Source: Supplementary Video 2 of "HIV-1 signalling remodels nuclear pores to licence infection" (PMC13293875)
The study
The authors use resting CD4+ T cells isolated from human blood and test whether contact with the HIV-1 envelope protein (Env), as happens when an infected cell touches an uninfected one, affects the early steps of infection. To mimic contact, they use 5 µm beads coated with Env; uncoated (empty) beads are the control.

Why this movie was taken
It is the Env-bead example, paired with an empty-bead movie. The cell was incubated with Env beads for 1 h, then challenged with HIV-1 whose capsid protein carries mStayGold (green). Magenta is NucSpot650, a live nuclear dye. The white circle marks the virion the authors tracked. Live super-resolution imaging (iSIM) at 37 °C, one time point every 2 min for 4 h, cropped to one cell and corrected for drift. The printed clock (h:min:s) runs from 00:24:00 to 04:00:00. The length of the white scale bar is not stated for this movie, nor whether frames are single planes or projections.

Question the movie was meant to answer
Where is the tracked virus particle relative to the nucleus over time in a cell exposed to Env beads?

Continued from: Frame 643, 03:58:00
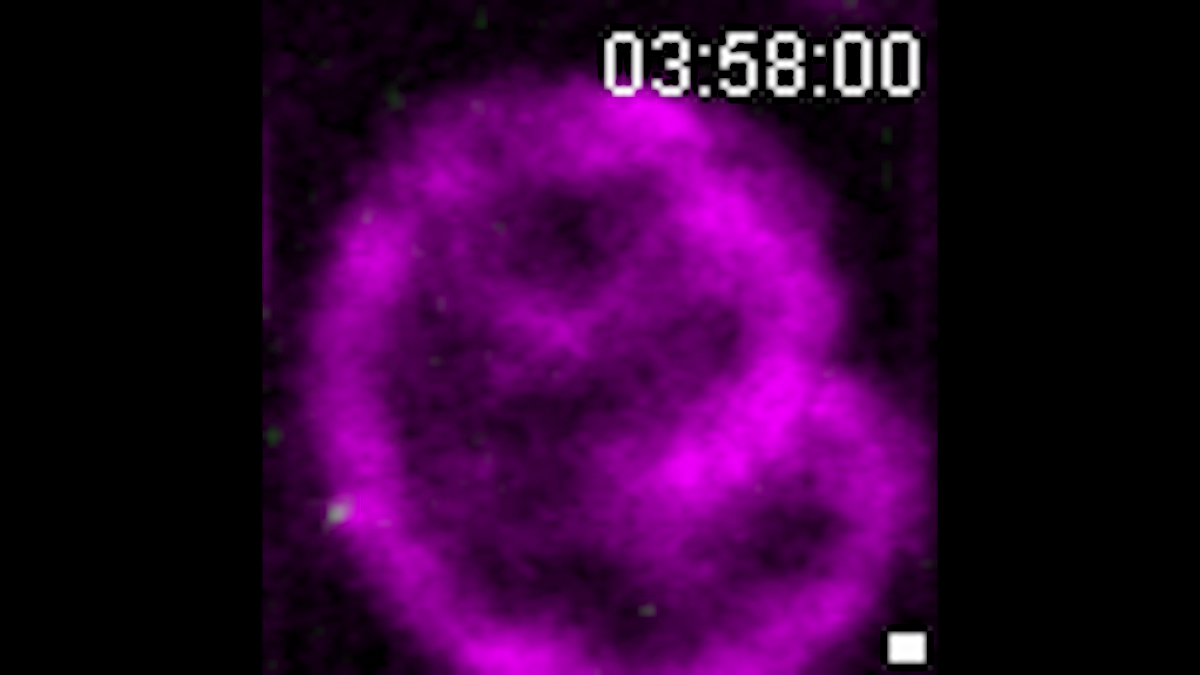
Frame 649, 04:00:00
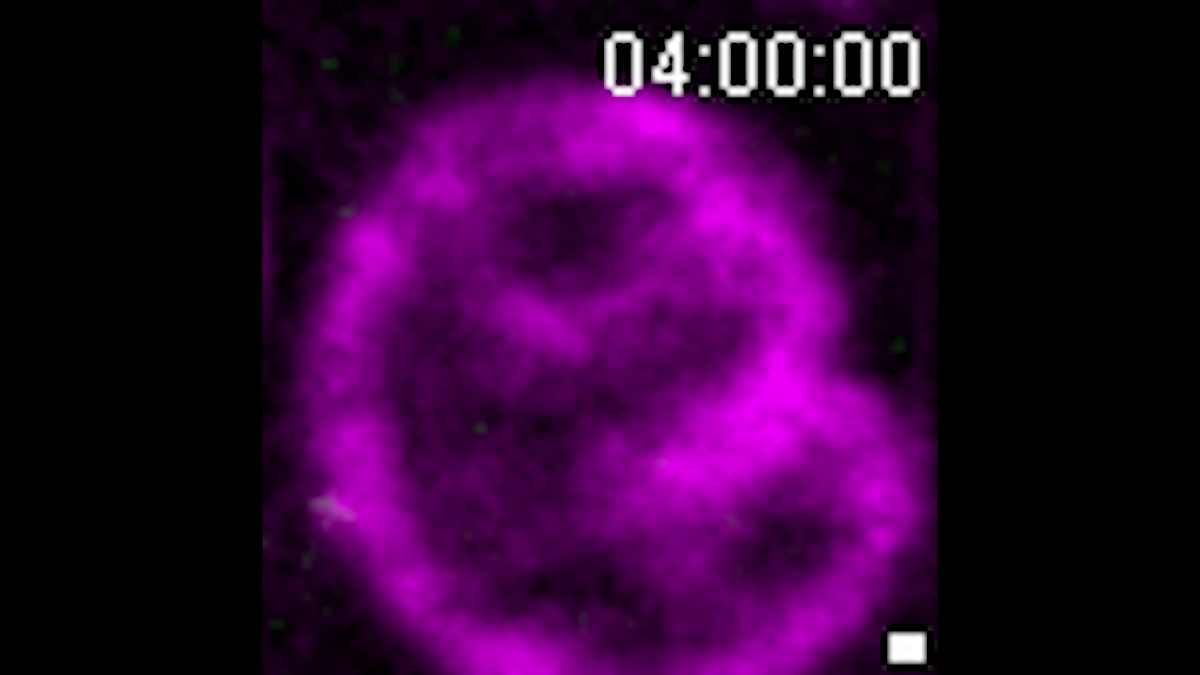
The tracked virus particle ends the movie at the outer nuclear margin, with no clear entry after four hours. Its capsid signal dims and stretches across the rim edge in this last step. The same change has come and gone many times, so movement in depth or during exposure is likelier than sudden uncoating or passage through a pore. The speck over the lower nuclear interior is gone and a different one appears elsewhere, which supports noise rather than imported capsid.

The chromatin strand below the upper pocket becomes more distinct while cleft and lobes persist, probably through a slight change in tilt or focus.

Over the whole movie, the particle lies on the nuclear edge until 132 min, sits within the rim from 134 min for about 90 minutes, then works its way back to the outer edge by 236–240 min. That fits a core held at the envelope, perhaps at a pore, without completing import, but a virion in the thin cytoplasm or at the cell surface is not excluded. This cell alone cannot show whether Env contact caused that association; the empty-bead comparison across many cells is needed.

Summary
A resting CD4+ T cell holds its nucleus inside a very thin layer of cytoplasm, so an incoming HIV-1 particle is close to the nuclear envelope almost from the start. From other work, fusion releases a capsid core that travels to a nuclear pore and can pass through it. Here the tracked capsid starts on the outer edge of the NucSpot650 rim at 24 min, opposite the nuclear cleft. It stays centred on or close to that edge until 132 min, sometimes carried with the nucleus, sometimes lagging, and sliding along the margin at 128–132 min. At 134 min it shifts inward by nearly its own width, into the outer part of the chromatin rim, and stays at that depth until about 206 min, following the nucleus through large movements with almost no slip (clearest at 152–166 min). From about 208 min it edges outward, and at 236–240 min it is back on the outer edge, having slid along the rim. It fades and recovers several times, probably by moving in depth, on top of a lasting decline. The nucleus keeps its cleft while it shifts, tilts and changes shape.

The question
The movie answers this well for position, less so for mechanism. The tracked particle is at the nuclear edge from 24 to 132 min, within the rim from 134 min for about 90 minutes (circled at 144 min), and on the outer edge again by 236–240 min. It is never clearly inside the nucleus or past the brightest part of the rim. In other cells, HIV-1 complexes that are imported first stay at the envelope for 1.5 ± 1.6 h (PMC5578721), so a stay this long would suit docking. The movie cannot distinguish a core at a pore from a virion above or below a tilted edge, because there is no pore, lamina or plasma membrane marker and the depth imaged is not stated. Identity is inferred across the 28 min gap; the circle at 144 min supports it. In the empty-bead movie, the authors' description reports docking at 2 h 6 min and release at 2 h 34 min, a shorter stay, but one virion in each cell cannot show an effect of Env.

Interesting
1. The capsid steps into the rim within 2 min at 134 min, moves with the nucleus, then backs out by 240 min. This may be docking without completed import, or a virion moving over a tilted edge. Confidence is moderate for the movement, low for the mechanism. Two-colour 3D imaging with a pore marker and a fusion reporter, with and without a fusion inhibitor, would test this.

2. The capsid signal falls to about 60% of its early level by 102–116 min and about 20% by 178–240 min. Bleaching, depth, release of loose capsid protein at fusion, or partial uncoating could each contribute; no bright reference particle stays in view throughout. Confidence in a cause is low. A fusion reporter and immobilised virions as a bleaching control would help.

3. NucSpot650 signal lies beside bright capsid objects beyond the far end of the nucleus (48–64 and 138–140 min). This could be virus on DNA-containing debris, but motion between exposures could mimic it. Confidence is low. Simultaneous two-channel imaging and DNase treatment would help.

4. Chromatin forms a clearer peripheral band with time: the rim-to-interior NucSpot650 ratio rises from about 1.1 to 1.5. The empty-bead cell shows a similar, smaller rise, from 1.1 to 1.3. Env is therefore not needed for it, and tilt, focus or slow dye redistribution are likelier. Confidence is low to moderate. Volumetric imaging with lamin and histone markers across bead conditions would separate these.

